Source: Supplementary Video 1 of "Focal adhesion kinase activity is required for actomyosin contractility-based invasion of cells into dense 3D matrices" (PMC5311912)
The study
The authors compare mouse embryonic fibroblasts with normal focal adhesion kinase (FAK), without FAK, or with only a kinase-dead form (R454), and test how FAK bears on cell mechanics and on invasion into dense collagen gels.

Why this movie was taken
It shows one representative FAK wild-type (FAKwt/wt) fibroblast in a 3D collagen fibre matrix; a companion movie shows a FAK R454/R454 cell. The file order and caption point to the wild-type cell; no genotype is printed in the frames. It is a single panel of live-cell phase contrast, in grey, with no fluorescent marker; the cell and the collagen fibres are seen by phase contrast only. For this kind of imaging, cells were seeded on collagen gels, left to invade for three days, then filmed every 5 min for at least 1.5 to 3 h; the interval for this file is not stated separately and no clock is printed. 20 frames. Scale bar 20 µm.

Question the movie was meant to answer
How does the cell behave inside the matrix over time, and what, if anything, happens to the collagen fibres around it?

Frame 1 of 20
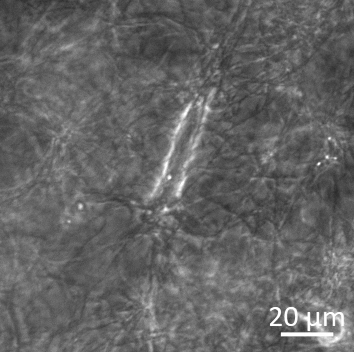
A mouse embryonic fibroblast, most likely FAK wild-type, sits embedded in a dense collagen network after about three days of invasion. It is a stretched spindle, its bright-edged body roughly 45-50 µm long and about 10 µm wide, the shape of a fibroblast polarised along one axis and confined by fibres.

In other work, such cells grip collagen through integrins clustered in adhesions. Actomyosin contraction pulls on those grips, and FAK, as both kinase and scaffold, helps adhesions turn over and signal to Rho-family GTPases and so to contractility. To advance, the cell must protrude, hold, pull its bulky nucleus through the pores and release its rear. The same forces can drag or align fibres, so the collagen serves as a strain gauge for an otherwise unlabelled cell.

The matrix already looks organised around the cell: strands run parallel to its axis beyond one tip, while at the other tip fibres converge on a dense knot and radiate away from it. This probably reflects earlier pulling, although the cell could instead have followed existing bundles. A single frame shows neither the direction of travel nor whether tension is active now; fibre displacement in later frames would test that.

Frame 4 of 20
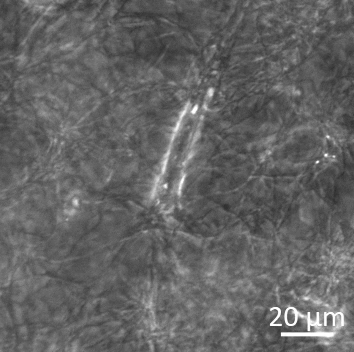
The fibroblast holds its position and spindle shape over these three intervals (about 15 min if filmed every 5 min), while its ends and interior stay active. Its two edges remain nearly straight and parallel, as expected of a cell anchored at both ends and held under steady actomyosin tension, though confinement by the fibres could keep the same shape.

Inside, a bright granule, probably a vesicle or lipid droplet, travels about 3-4 µm toward the knot of fibres, most of it early on. This could be motor-driven transport or cytoplasmic flow, and does not itself establish a front. At the knot, a pale rounded lobe, already faintly present at the start, rounds up by the second frame and then changes shape, perhaps a small protrusion or bleb probing the matrix. At the opposite tip, a compact bright body forms and persists, possibly a membrane fold or gathered cytoplasm.

The collagen shows no pull toward the cell: the fibres beyond its two ends keep their separation to within about 0.4 µm, which fits steady rather than rising tension. An arched fibre beyond the knot becomes sharper, but other distant fibres do too, so a focus shift is the safer reading.

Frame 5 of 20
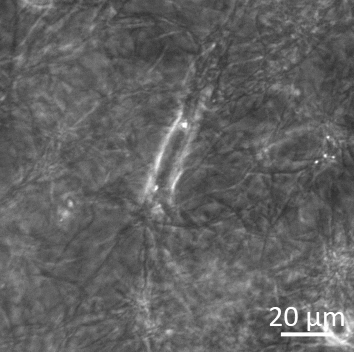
The fibroblast and the collagen attached to it are now displaced together, the first fairly clear sign of mechanical coupling. Over one interval (about 5 min if filmed at that rate), the lower body, the knot and the fibres below it shift sideways by roughly 2-3 µm. The collagen on the flank they move toward travels about 2 µm the same way, almost undiminished to the edge of view, while the opposite flank follows less and its distant bright particles, like the upper fibres, hardly move, so simple stage drift cannot explain it. Sideways motion is not ordinary crawling, and the cell is not drawing that flank in. A pull from beyond it, or lost tension on the other side, carrying matrix and cell together, fits better than contraction by this cell.

The body also bows slightly. At its upper end the bright margin loses several micrometres and the compact bright structure moves about 5 µm toward the knot relative to the cell. This fits cytoplasm withdrawing from that end, perhaps under actomyosin contraction; a true rear release is not yet shown, because the fibres beyond the two ends do not come closer. The arched fibre fades as other strands sharpen, so some change in focus still limits the strain reading.

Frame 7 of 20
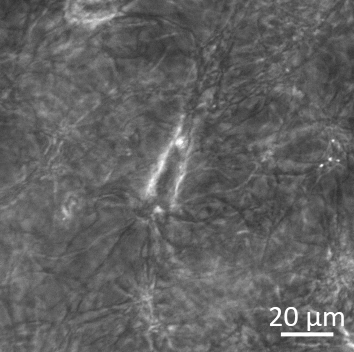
The fibroblast now appears to contract along its own axis and draw in the collagen at both ends, the clearest sign of traction so far. In the first interval the fibres beyond the knot move about 1.2 µm toward the cell and those beyond the opposite tip about 0.8 µm toward it from the other side, so the two sets come about 2 µm closer; the approach holds through the second interval. Movements that face each other cannot be stage drift, and collagen off the cell's axis follows less. Actomyosin pulling on adhesions at both ends would produce this, although neither is labelled here.

The cell shortens as it pulls. Its upper body narrows, and a compact bright structure reappears about 6 µm nearer the knot after spreading into streaks one frame earlier. It may be a membrane fold or displaced cytoplasm, though its identity across that gap is uncertain. The knot itself is carried about 1.5 µm toward the cell, so it yields rather than acting as a fixed anchor.

In the second interval the whole field shifts sideways by nearly 1 µm, so most of the apparent outward movement of the kinked fibre and the particles beyond it is not a response to the cell. Bright-edged neighbours, probably cells, enter near the arched fibre and leave the opposite corner, but forces from them would less easily draw both ends toward this cell at once.

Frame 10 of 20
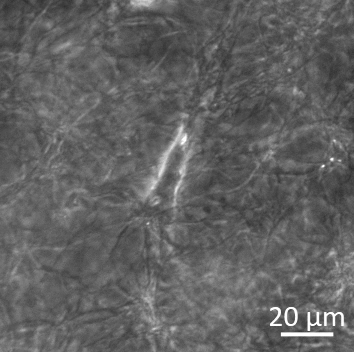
The fibroblast appears to ease its pull on the collagen and then partly renew it. In the first interval the fibres beyond the end opposite the knot spring about 1.5 µm away from the cell, while those beyond the knot move about 0.5 µm away on their side, undoing nearly all of the earlier 2 µm approach. Two intervals later the upper fibres return almost 1 µm toward the cell. Falling and then returning actomyosin tension, with elastic recoil of the gel, would explain this. The neighbour near the arched fibre, which travels roughly 20 µm and out of view, could add to the movement on that side, but not easily to the recoil beyond the knot.

The upper end of the cell moves in step: its bright margin first reaches slightly outward and the compact structure jumps about 4 µm outward, then both draw partly back, leaving the margin close to where it began. The earlier shortening was therefore not steady retraction of a rear.

At the knot, one cell edge becomes traceable about 4 µm farther in. Just past the knot a rounded lobe forms, ring-like at first, and is still there as a paler patch at the end, while smaller lobes beside it come and go. It could be a first protrusion or bleb pushed between the anchored fibres, though a focus change might expose it.

The kinked flank fibre stays put, so the release runs mainly along the cell's axis.

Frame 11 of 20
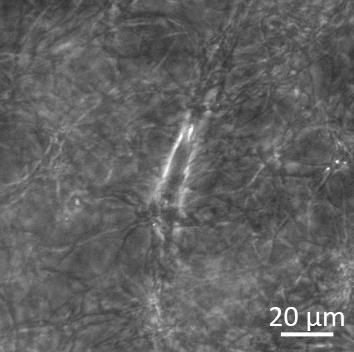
The fibroblast and its knot of collagen shift sideways together again, so they remain mechanically coupled. In one interval the lower body, the knot and the fibres below it move about 2-3 µm toward the flank with the kinked fibre. That fibre and the bright particles beyond it move roughly 1.5-2 µm the same way, away from the cell, while upper fibres and a short strand beside the knot barely move. Because the flank is not drawn inward, the cell pulling on it is a poor explanation. A pull from beyond that flank, or loss of tension on the opposite side, fits better.

The end opposite the knot now reaches farther out: its margins can be traced about 4 µm beyond before, and the compact bright structure follows. This weakens my earlier reading of that end as a retracting rear. A pale, elongated lobe also appears just past the knot, possibly a protrusion squeezing between anchored fibres, though a focus change could reveal both.

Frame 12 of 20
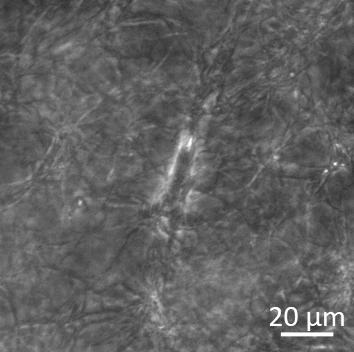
The fibroblast appears to contract again, and this time the collagen comes toward it from every side. The fibres beyond the knot and those beyond the opposite tip each move about 1 µm toward the cell, bringing the two sets 2 µm closer in one interval; a bright particle on one flank moves about 1.2 µm inward and the particles beyond the kinked fibre return by just under 1 µm. Convergence on one cell from both ends and both flanks is hard to explain by stage drift or by a single distant pull, so traction by this cell is the best reading, although a force through the depth of the gel cannot be seen.

The cell's far end shortens with the pull. The compact bright structure moves about 5 µm back toward the knot, and the margins that had reached beyond it fade, so the outward reach one frame ago was temporary.

At the same time the knot end swells. On the flank just above the knot, a pale fan roughly 12 µm across replaces the cell's sharp edge, and the lobes past the knot become fuller. These are probably broad protrusions or blebs spreading between fibres, perhaps pushed out as contraction raises internal pressure; the blurred cell edges mean a tilt or focus change could also expose them.

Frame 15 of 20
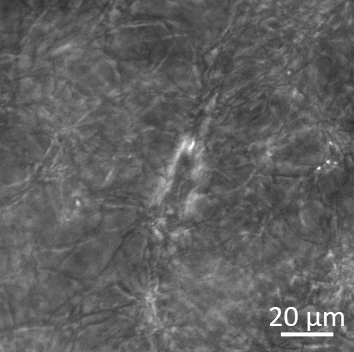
The fibroblast keeps its protrusions around the knot while the pull along its axis holds for one interval and then partly eases. Fibres beyond its two ends, close together at first, move about 1 µm apart in the second interval, consistent with a partial drop in tension rather than a full release.

In the last interval the collagen on the kinked-fibre flank moves toward the cell: the fibre and the bright particles beyond it travel about 2 µm inward, reversing their earlier outward shift, while the cell's upper end stays nearly in place. The opposite flank shifts only about 0.4 µm, away from the cell, so the two flanks end closer together. Because the movement is as large far from the cell as beside it, recoil after a distant pull eased fits at least as well as one-sided contraction by this cell. The kinked fibre also looks more curved, as a slackened strand would.

The pale fan persists, and a second rounded lobe appears above it on the same flank, probably continued lateral protrusion or blebbing. Past the knot, a sharp streak on one side and a pale lobe on the other stay in place throughout, although the lobe's outline softens. The cell may therefore be holding a foothold beyond the knot, squeezed between its fibres. The compact structure stretches outward and shortens again, so the far end fluctuates without clear net retraction.

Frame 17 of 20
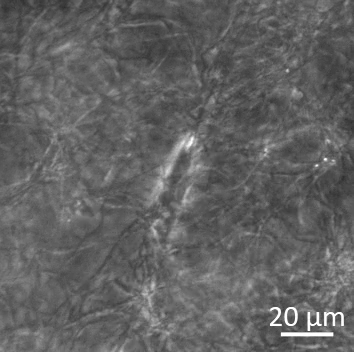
The fibroblast withdraws its side protrusions above the knot and returns there to a smooth spindle, as expected if actin spreading stops and cortical actomyosin tension pulls the membrane back to the cell axis. The pale fan and the lobe over it shrink within the first interval. The flank edge is then traceable down to the knot. Protrusions lasting only a few frames look exploratory, with no lasting grip on nearby fibres, although sharper fibres on this side mean a focus shift may exaggerate the change. The streak and pale lobe past the knot do not withdraw, so the cell keeps what may be a foothold beyond the fibres it is squeezed between.

The collagen stays almost still at first. In the last interval the kinked fibre and the particles beyond it move nearly 1 µm inward, and fibres beyond the knot move roughly 1.5 µm up and across, about 0.8 µm of it along the axis toward the cell. The upper fibres and the opposite flank move by no more than about 0.3 µm, so this is regional strain rather than a shift of the whole field. Contraction at the knot end of this cell is plausible, but a one-sided pull or relaxation elsewhere in the gel would look similar. The compact structure at the upper end slides about 1 µm outward without the fibres around it, so it moves within the cell.

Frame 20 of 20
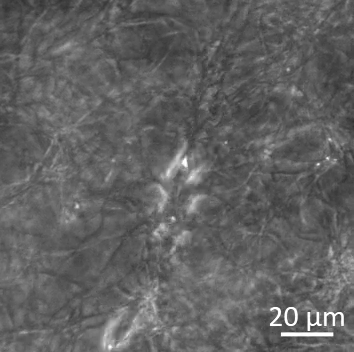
The fibroblast appears to pull once more on the collagen and then let go, as its smooth spindle breaks into an irregular, lobed outline. Little changes in the first interval. In the second, two lobes swell on the kinked-fibre flank while the fibres beyond the two ends come about 1.3 µm closer, mostly by movement on the knot side. Protrusion during a pull fits contraction raising internal pressure and pushing out blebs, though broad actin-driven protrusions could look the same.

In the last interval lobes mark both flanks, the edges break into short curved segments, the compact bright structure jumps about 8-9 µm toward the knot, and the upper margin draws in about 3 µm. The collagen recoils outward at both ends together: the two sets of fibres move about 2 µm apart, roughly 1 µm on each side. Loss of grip at the upper end would explain fibres springing back just as that end withdraws, and would drop the load on the other end too; no adhesions are visible to confirm it. Some upper fibres blur, so a focus change may exaggerate the break-up. A bright-edged neighbour, probably another cell, reaches the radiating fibres beyond the knot and might pull those, but it does not readily explain the recoil beyond the opposite end.

The streak and lobe past the knot remain while the rear shortens, which hints at a slow advance through the knot.

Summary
A presumed FAK wild-type fibroblast in collagen behaves as a contractile cell that pulls on the fibres at both its ends, lets go, and pulls again. Times assume 5 min per frame. At 0 min the cell is a straight spindle ending at a knot of converging fibres. At 20 min (frame 5) its lower body and the knot shift sideways with the surrounding gel, and swing back by 50 min (frame 11). Along the cell's axis the collagen is drawn in at both ends at 25 min (frame 6), released at 35 min (frame 8), drawn in further by 55 min (frame 12), partly eased at 65 min (frame 14), drawn in again by 90 min (frame 19) and released at 95 min (frame 20). Each main pull or release changes the distance between the two sets of fibres by 1-2 µm in one frame.

The end opposite the knot finishes roughly 15 µm nearer to it, in jumps and with returns. A lobe past the knot from about 35-40 min (frames 8-9) and a sharp streak beside it from 50 min (frame 11) persist to the end, while side lobes above the knot come and go. This fits slow advance through the knot with stepwise withdrawal of the rear; focus changes add uncertainty.

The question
Largely answered for this cell. It draws in one end, keeps what may be a foothold past the knot, and moves the collagen around it. The best evidence for its own traction is that fibres beyond both ends move toward it together (frames 6 and 12), from both flanks as well in frame 12, and recoil together (frames 8 and 20). At the peak, frame 12, these fibres are about 4 µm closer than at the start, across some 95 µm, or about 4% strain. The strain is largely reversible: about 2 µm remains at frame 19 and about 0.5 µm at frame 20. The sideways swings (frames 5, 11 and 15) are as large far from the cell on one flank, so another source, or loss of tension elsewhere, explains those better. The organised fibres in frame 1 could record earlier pulling. In the companion FAK R454 movie a rounder cell moves its matrix less from frame to frame, roughly 0.2 µm against 0.4 µm here on average. That agrees with a role for FAK, but one cell of each kind, with different shapes and unstated intervals, cannot show it.

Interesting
1. The cell pulls in pulses, and the last release coincides with withdrawal of the rear (frame 20). Loss of adhesion there could drop the load, or contraction itself could fade. I am fairly sure of the matrix motion, less of its cause. In ocular fibroblasts in collagen, force generation was linked to "on the spot" protrusion and retraction (PMC2764386), and in other fast-moving cells in 3D matrix rear retraction depends on membrane tension and RhoA-ROCK1 signalling (PMC6863396). Imaging adhesions and myosin with embedded beads, at intervals well below 5 min, would show which comes first.

2. Side lobes swell as the collagen is drawn in (frames 12 and 19) and shrink in between (frame 16). Contraction may raise internal pressure and push out blebs, or the cell may alternate with actin-driven spreading. Two coincidences are weak evidence. Membrane and actin reporters, with myosin or Arp2/3 inhibition, would separate these.

3. A neighbour, probably a cell, reaches the radiating fibres beyond the knot (frame 20). In other work, dynamic contractions of fibroblasts in fibrous collagen attract distant macrophages (PMC6478854), so pulses like these might also guide other cells, but chance is equally possible here. Longer 3D imaging of many cell pairs would test whether cells approach along connecting fibres more often than expected.

